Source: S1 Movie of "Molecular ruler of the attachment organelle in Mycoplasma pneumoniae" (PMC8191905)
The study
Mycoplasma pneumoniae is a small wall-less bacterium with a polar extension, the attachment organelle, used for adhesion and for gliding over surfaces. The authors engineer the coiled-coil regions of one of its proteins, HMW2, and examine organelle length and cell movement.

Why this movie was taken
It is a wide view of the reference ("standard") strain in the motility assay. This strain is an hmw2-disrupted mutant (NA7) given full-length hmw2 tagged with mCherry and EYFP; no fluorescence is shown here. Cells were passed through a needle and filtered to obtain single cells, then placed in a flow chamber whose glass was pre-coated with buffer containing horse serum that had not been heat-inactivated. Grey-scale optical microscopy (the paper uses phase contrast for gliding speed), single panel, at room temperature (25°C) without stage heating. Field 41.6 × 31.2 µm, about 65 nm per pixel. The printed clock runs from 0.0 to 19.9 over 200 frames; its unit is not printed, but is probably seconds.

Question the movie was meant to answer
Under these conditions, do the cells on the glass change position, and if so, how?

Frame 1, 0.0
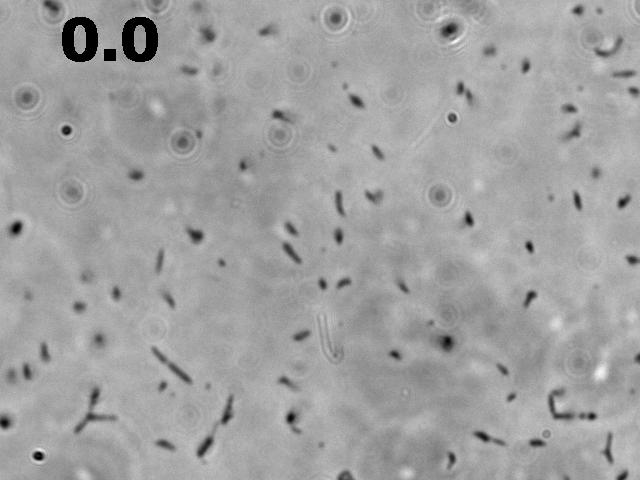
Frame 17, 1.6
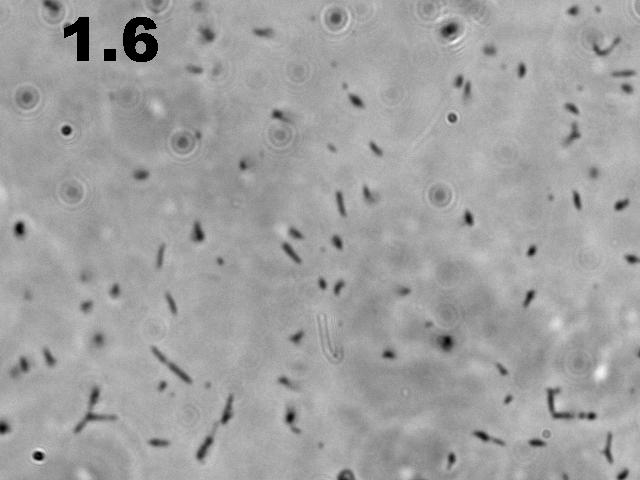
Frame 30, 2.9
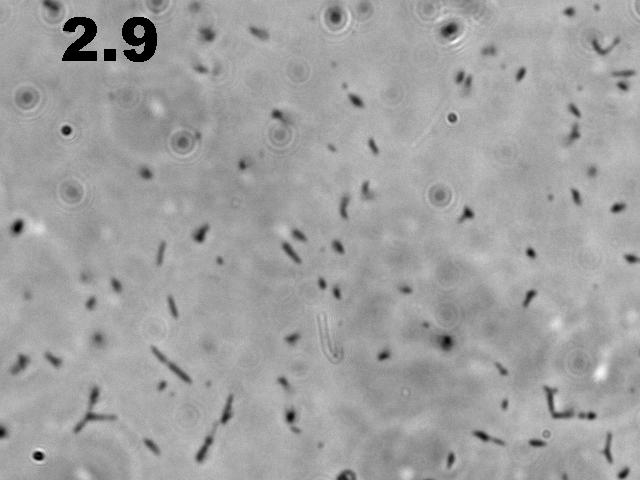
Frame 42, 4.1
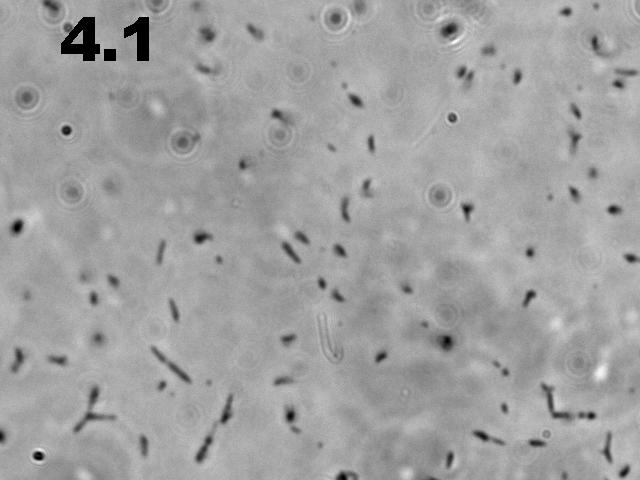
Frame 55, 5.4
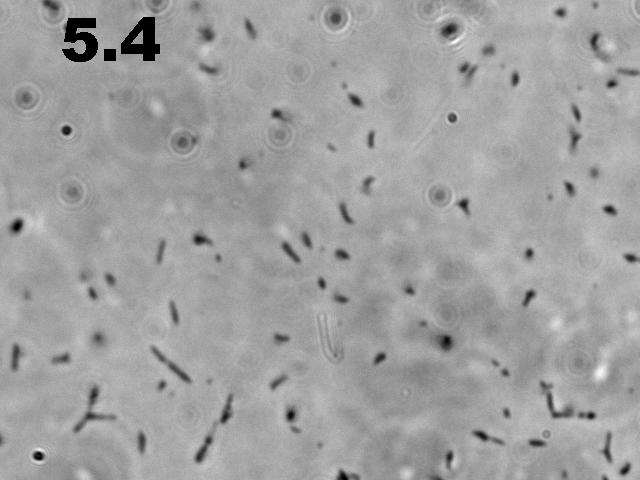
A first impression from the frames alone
A body much smaller than the cells creeps steadily over the glass. The notes do not mention this dot. It is far shorter than neighbouring rods. At the start it lies below the wedge-shaped cell and to its right; it creeps toward the top of the field and ends roughly level with that cell's broad end. By eye on the contact sheets it travels about 1.7 µm in 20 clock units, roughly a quarter of the typical gliding pace. The wedge's broad end and a blurred spot nearby stay put, so field drift does not explain it. A second small dark body slowly crosses beneath the optical ring at upper left by a similar distance, but leftward. In other work, certain mutants (for example those lacking P41) shed attachment organelles that glide alone. A minicell, a fragment sheared by the needle or a detached organelle is therefore a possible reading. A whole cell standing on end could look the same.

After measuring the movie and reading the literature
Five tiny bodies glide; one breaks free
In one film of Mycoplasma pneumoniae, five bodies much smaller than typical cells glide steadily over the glass while most other specks stay still, and one of the five separates on camera from a small cell-shaped object; whether they are detached motile tips was not tested.

Nothing in this movie identifies what the small bodies contain: there is no fluorescence, DNA stain, wild-type control or unsheared sample. What can be shown is motion, size and one separation.

Mycoplasma pneumoniae pulls itself along with one polar structure, the attachment organelle. The first reader saw a dot creeping over the glass. It is real. After removing a drift of under 3 pixels set by 19 stuck objects, it travels about 1.6 µm in 20 clock units. Its motion is near-ballistic (exponent 1.92) and its slightly long axis stays a median 4° from its path. Five of six stuck specks measured the same way go nowhere. The reader's second dot moves 1.47 µm, and three more bodies of this class glide. That makes five.

Most small objects do not move. A fixed-rule census finds three movers among 17 distinct compact objects, or three of eight matched in darkness; two of the five movers escape the rule. The movers are mostly slow: three of the four with measured speeds lie more than 2 SD below the paper's 182 ± 36 nm/s. All four measured headings point upward, but whole cells go up and down equally (15 and 14), so flow is unlikely.

One body, D, is seen to separate. A tapered object about 1 µm long barely moves until frame 29, then parts within a few frames. Its rear outer edge jumps back 0.10 µm, ten times its scatter; a control that merges two blobs does not move that edge. Total darkness is unchanged. A link under tension that broke would do this. So might the end of a small cell's division: the rear piece keeps retreating, and the pair has only about half a typical cell's darkness. It is one event, and my search for others failed its own control.

The best reading, at about 60%, is motile pieces containing an organelle and little else. Needle passage and a 0.45 µm filter may have made the free ones. Very small cells remain possible.

All five source figures were opened, as were S3 Table and S2 Movie. None reports this. The nearest paper I opened describes motile, mostly DNA-free minute cells in an M. genitalium mutant, rare in wild type; a review reports the same in P41 mutants of this species. What is left as new is the strain, and one separation on camera. Imaging its own mCherry/EYFP with a DNA stain, with and without the needle, beside wild type, would decide.

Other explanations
1. Fragment made by the needle (more than 10 passes) or the 0.45 µm filter, carrying an organelle: about 40% as the origin of A, B, C and E; overlaps the best explanation. Against as the whole story: D separates long after that step, though from a possibly damaged parent.

2. Genuine very small cell with DNA: about 25%. For: sizes vary, and the pair's rear piece and A-E could be small cells. Against: MG491 minute cells were mostly DNA-free, but in another species. Needs a stain.

3. Whole cell standing on end: about 8%. For: a short outline. Against: low darkness, long axis along the path, no swing to full length in 20 s.

4. Drift, flow or diffusion: about 2%. Against: still specks, curved paths, exponents near 2, no directional bias of cells. For: all four measured headings have an upward component.

5. A dragged by the rotating wedge cell: about 2%. It travels before and after the wedge's tail comes near.

6. D event only. End of division of a small cell: about 35%. For: two unequal parts moving apart, rear piece also retreating, darkness conserved. Two unlinked touching bodies: about 15%. Against: recoil of 0.10 µm not produced by the merging control. Organelle breaking from a cell or fragment: about 50%.

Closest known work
Nearest opened: PMC4833410. M. genitalium MG491 F157A-F158A makes minute cells under 0.35 µm; 93.3% of those analysed had no detectable DNA stain and 54.1% of these were motile, read as detached organelles; "rarely observed" in wild type. Same: size class and independent gliding. Differs: other species, anchor-protein mutant, DNA tested.

PMC4923136 (opened): review; in P41-lacking M. pneumoniae the organelle occasionally detaches and glides independently (citing Hasselbring & Krause 2007a,b). Same: species and behaviour. Differs: P41 mutant.

PMC2168445 (Hasselbring & Krause 2007b): tried, not available. Hasselbring & Krause 2007a: not found. Their wild-type rates are unknown to me.

PMC8475190 and PMC11984735: opened; the passages returned report nothing like this.

PMC8191905 (source): does not report it in what I read.

Left as new: five gliding small bodies and one on-camera separation in the HMW2-complemented reference strain.

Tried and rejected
- Stage drift: measured and removed.
- Automated search for other separations: it listed 15 places but not the D event, so it failed its positive control. Nothing is concluded about how common separations are.
- One of those places, (290,416), was viewed: a still short rod beside a moving cell, not a break.
- Recoil by peak position (0.12 µm, first version): replaced by the outer edge (0.10 µm), because the merging control shifts the peak by 0.03-0.06 µm.
- "No net advance before the split" (first version) was too strong: the front edge crept 0.05 µm and the rear 0.02 µm over frames 1-29.
- Two-Gaussian amplitudes before the split are degenerate; fitted spacing (0.47 µm at f29, 0.69 at f33) is approximate.
- Census rule misses B and E; both are counted only by separate tracking.
- Dust-ring fit at (546,434) wandered; discarded.
- A's automatic track stops near the wedge at frame 171; later positions come from a centroid.
- Fixed apertures off D's path gave 231 at frame 140; not used.
- Small movers at the field edge not counted.
- "A quarter of the gliding pace" not supported.

